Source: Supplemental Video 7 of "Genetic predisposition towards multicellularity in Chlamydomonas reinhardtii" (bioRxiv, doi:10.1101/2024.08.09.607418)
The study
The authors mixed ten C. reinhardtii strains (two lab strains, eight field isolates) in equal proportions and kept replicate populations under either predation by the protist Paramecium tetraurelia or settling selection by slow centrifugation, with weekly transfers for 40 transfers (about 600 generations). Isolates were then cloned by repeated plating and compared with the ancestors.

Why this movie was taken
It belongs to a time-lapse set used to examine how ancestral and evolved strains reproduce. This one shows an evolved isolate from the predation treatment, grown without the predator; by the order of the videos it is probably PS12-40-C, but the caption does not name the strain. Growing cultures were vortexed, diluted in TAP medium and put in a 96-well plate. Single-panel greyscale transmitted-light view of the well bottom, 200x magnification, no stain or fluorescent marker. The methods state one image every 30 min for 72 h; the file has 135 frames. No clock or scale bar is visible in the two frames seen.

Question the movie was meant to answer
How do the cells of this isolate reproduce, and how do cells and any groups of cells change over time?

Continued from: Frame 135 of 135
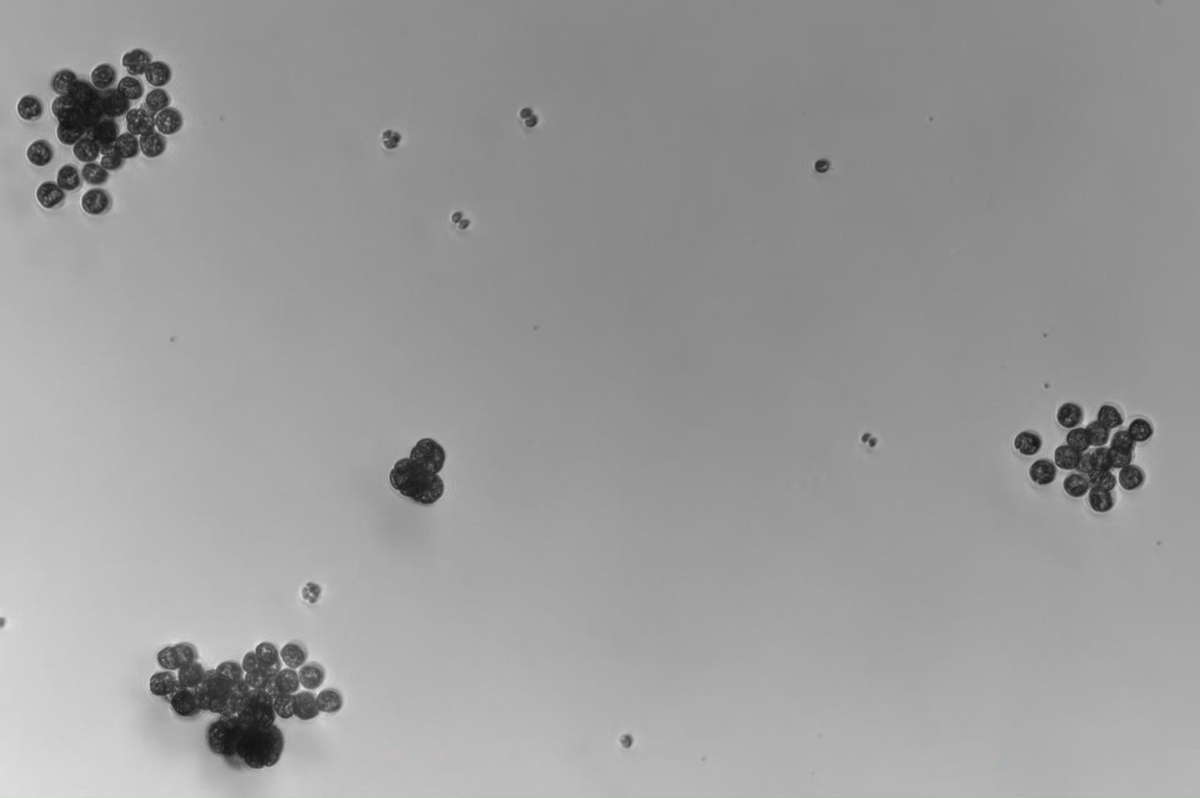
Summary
This isolate reproduces by multiple fission, and its daughters stay together and grow before they separate. At the start, dense cells stand alone or in compact clusters. Fission begins at about 7.5 to 8.5 h in both large clusters and in the largest lone cell, which is a ball of many small cells by 17.5 h; the lower cluster's remaining large cells divide from about 18 h. The middle cluster cleaves later, one cell at a time, between about 27 and 42 h. Families grow steadily without visibly releasing cells. The oldest ball becomes oblong from about 33 h and loosens from 48 h, while the lobes of the large clusters shift apart. Daughters separate singly from about 54.5 h, and families open in sudden steps between about 63 and 67 h. Retained wall or sticky matrix probably held them, then failed under growth or digestion. Freed cells stay nearby without swimming, and two visibly divide again. The middle cluster keeps growing but remains compact, and the isolated pale cells never visibly grow.

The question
Dividing cells of this isolate reproduce clonally by multiple fission, forming groups that last for roughly 40 hours or more and then can break into grown single cells. The movie answers this clearly for how groups form: frames 15 to 45 show lone and clustered cells dividing in place, frames 55 to 85 show the same in the middle cluster, and no separate cells assemble into a group. Frames 53 to 89 show retention with growth; frames 96 to 135 show loosening and release; frames 128 to 132 show two freed daughters cleaving into new rosettes, which closes one turn of the life cycle. In Supplemental Video 1, by contrast, a small group disperses over a few frames and most of its cells leave the spot. The answer is partial because the binding material is unresolved, only four dividing groups are followed, and few second fissions are seen.

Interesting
1. Daughters grow substantially before release, and the older families open within roughly the same half day. Growth may overstretch the wall, or hatching enzyme may act late; C. reinhardtii mutants with too little wall-degrading metalloproteinase hatch slowly and form similar groups [PMC11638089]. Earlier isolates evolved under Paramecium were held by matrix in some strains and by the mother wall in others [PMC6382799]. The delay is clear here, its cause is not. Adding wild-type lytic enzyme early, and separately blocking growth after fission, would distinguish these.

2. Attached cells in the middle cluster divide up to about 13 hours apart, and whole families remain joined to neighbouring families. Starting clusters may therefore be sisters from an earlier fission, nesting two generations; the upper cluster proves to hold four families. Asynchrony is well supported, nesting only probable. Tracking from single cells with a wall stain would test it, and measuring cell size at cleavage would show whether a size threshold sets the timing.

3. Isolated pale pairs and quartets keep their number and size for 67 h, while one small dense cell stays single and shrinks by about 15% in diameter during the first 30 h. Death or arrest is likely, but which is unknown. A viability dye, chlorophyll fluorescence and transfer to fresh medium would tell, and would show whether retained sisters share a fate.

